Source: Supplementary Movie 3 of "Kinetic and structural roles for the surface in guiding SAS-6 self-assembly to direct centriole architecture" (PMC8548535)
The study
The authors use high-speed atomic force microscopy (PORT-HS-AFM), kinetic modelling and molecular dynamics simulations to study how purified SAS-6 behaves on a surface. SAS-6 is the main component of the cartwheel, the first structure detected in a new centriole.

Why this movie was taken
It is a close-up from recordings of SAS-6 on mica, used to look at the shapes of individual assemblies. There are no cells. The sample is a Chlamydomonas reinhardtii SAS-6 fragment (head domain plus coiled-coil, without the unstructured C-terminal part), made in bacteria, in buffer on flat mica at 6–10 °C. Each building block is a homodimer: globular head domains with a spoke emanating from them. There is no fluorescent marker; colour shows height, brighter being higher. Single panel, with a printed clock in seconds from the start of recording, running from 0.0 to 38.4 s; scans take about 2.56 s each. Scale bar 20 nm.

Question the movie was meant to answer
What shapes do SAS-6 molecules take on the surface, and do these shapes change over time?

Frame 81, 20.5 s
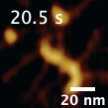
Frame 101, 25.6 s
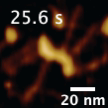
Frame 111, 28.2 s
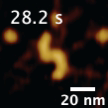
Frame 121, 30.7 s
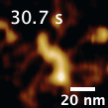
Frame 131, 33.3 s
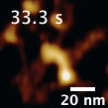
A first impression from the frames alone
Long-lived S made of two oppositely facing arcs, with almost enough protein for a ring. From 20.5 s the chain is an S in every scan through 30.7 s and again at 35.8 s. Its halves curve in opposite directions and low strands, probably spokes, often leave the opposite convex sides. Ring assembly needs all spokes to face outward, so one contact is probably rotated by about a half-turn relative to the ring contact. Each dimer's heads are roughly two-fold symmetric about the spoke, so either face of an arc could plausibly lie on mica, and two arcs that landed independently could meet with opposite facing. A surface that helps by flattening SAS-6 could then also trap wrongly facing arcs. The bond at the junction is inferred, because the ridge could also be two touching or overlapping arcs.

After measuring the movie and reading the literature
S-shaped SAS-6 chains face two ways
Two curved pieces of the centriole protein SAS-6 can meet end to end on mica and form an S with spokes mostly pointing out on opposite sides; the authors already report such S shapes, and how the two pieces are held together remains unresolved.

SAS-6 dimers join through their heads into arcs with spokes outward, and arcs close into rings. Is the S in this movie one assembly with two opposite facings, and what holds it?

What could not be tested comes first. AFM at this resolution cannot show whether one head contact is rotated by a half-turn, and the one measurement bearing on it does not generalise: spokes change side within 6.9 nm in 5 of 5 measured Movie 3 scans, but 8 of 9 gaps in other S objects are 11.7-24.9 nm, against 6.7 nm normally.

The S itself is seen. Two-sided turning passes in 5 of 7 scans from 20.5 to 35.8 s, in traces from two movie versions; it fails at 23.0 and 33.3 s. The traces disagree in detail at 30.7 and 35.8 s. The movie is a crop of Movie 1, which is therefore no replicate. There the chain becomes a V and then a compact body, with no ring seen in the scans that follow. Its length swings between 31 and 50 nm, against 47-57 nm round a ring, so 'almost enough for a ring' fits some scans only.

Opposite facing is seen for this S. With the join zone left out, spoke roots are 7 convex and 2 concave on one arc and 9 and 1 on the other. Across five hand-picked S objects, three support it (Movie 3, D, E), one is thin and one is not shown. C arcs scored 124 and 46. A cruder intensity test agreed for the lower arc but not the upper.

The route is seen too: in 3 of 3 objects followed, two bodies were apart before being joined, and E joined, parted, rejoined and parted. The join is continuous at 25.6-28.2 s and shows no overlap, but dips at 17.9 and 23.0 s. Touching arcs, a twisted stretch and one rotated contact all remain open. About 18 s with interruptions is not unusually long: an ordinary two-dimer contact lasts about 22 s (Fig. 2b).

The source paper already shows S shapes (Fig. 5c-f), reads them as a flattened helix, and accepts in review that one formed by fusion. Theory of adsorbed helical filaments, PMC7023455, already puts a half-turn at the inflection. What is left is the measured spoke side in three objects and one repeated joining. That is a small addition. Trapping of wrongly facing arcs by the surface is a reasonable but untested idea.

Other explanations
1. Helix flattened on mica with a twist-kink (the authors' reading). For: paper and reviewer reply; PMC7023455 places a twist of pi at an inflection; the wide spoke gaps in D and E (11.7-24.9 nm in 7 of 8 measured) could be a twisted stretch with lifted spokes. Against as sole origin: 3 of 3 followed objects arose by two bodies meeting. Compatible with fusion. My estimate of kink length (about the ring radius, 8-9 nm, if stiffnesses are similar) means the short Movie 3 gaps do not exclude it. Likelihood that spread twist holds the join 0.4.
2. Two arcs only touching, blurred by the tip. For: height dips, parting in D and E, wide spoke gaps (also expected if arc ends merely abut). Against: continuous ridge (0.90-0.94) at 25.6 and 28.2 s, though the tip cannot resolve a small gap. Likelihood as the whole explanation 0.35.
3. Overlap or crossing. Junction maximum never above 1.14 in the Movie 3 S scans. Likelihood 0.05.
4. All spokes on one side. Against: second-arc roots 9/1 for Movie 3, 4/0 for D, 15/4 for E. Not excluded for B. Likelihood for Movie 3 0.05.
5. Repeated-frame or splice artefact: scans match Movie 1. Below 0.05.
Likelihoods overlap because 1 and 2 can each go with opposite-facing fusion.

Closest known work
Nearest: PMC8548535 (source paper, opened): the same S, same movie, fusion acknowledged in review, helix-on-plane explanation. Left as new: measured spoke side of each arc (3 of 5 objects) and join-part-rejoin in one object (E).
PMC7023455 (opened, passages): adsorbed helical filament theory; twist of pi at an inflection. Same geometry, generic filament, no SAS-6 or fusion.
PMC8217511 (opened, passages): SAS-6 with monobody 15 forms helical linear assemblies, heads rotated about 45 deg and neighbouring coiled coils about 90 deg. Same protein and method; needs a binder and is not an S.
PMC9592557: seen in search only, not opened.

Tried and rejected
Side-intensity measure: spoiled by neighbouring heads and the opposite limb of tight C arcs. In several S scans it even went against the claim for the upper arc (concave brighter at 20.5, 23.0 and 28.2 s, equal at 35.8 s); the lower arc was convex-brighter in 6 of 7 scans from 20.5 to 35.8 s and unambiguously so, 7 of 7, counting 33.3 s (46/27, 40/23, 49/2, 23/3, 61/36, 41/12, 47/9).
First spoke count (71 convex/13 concave in 15 scans) let roots within 4 nm of the join count as convex on either side, and so favoured the claim; replaced by a check.
Spoke roots taller than a cut-off are not counted, which may hide clustered spokes in B.
S census: 102 candidates of 548 long objects, many false on inspection; no S frequency is claimed. The examples were hand-picked.
Area was not turned into dimer number. A check returned nothing and was rerun. Searches 26 and 34 did not find the two theory papers the source cites.

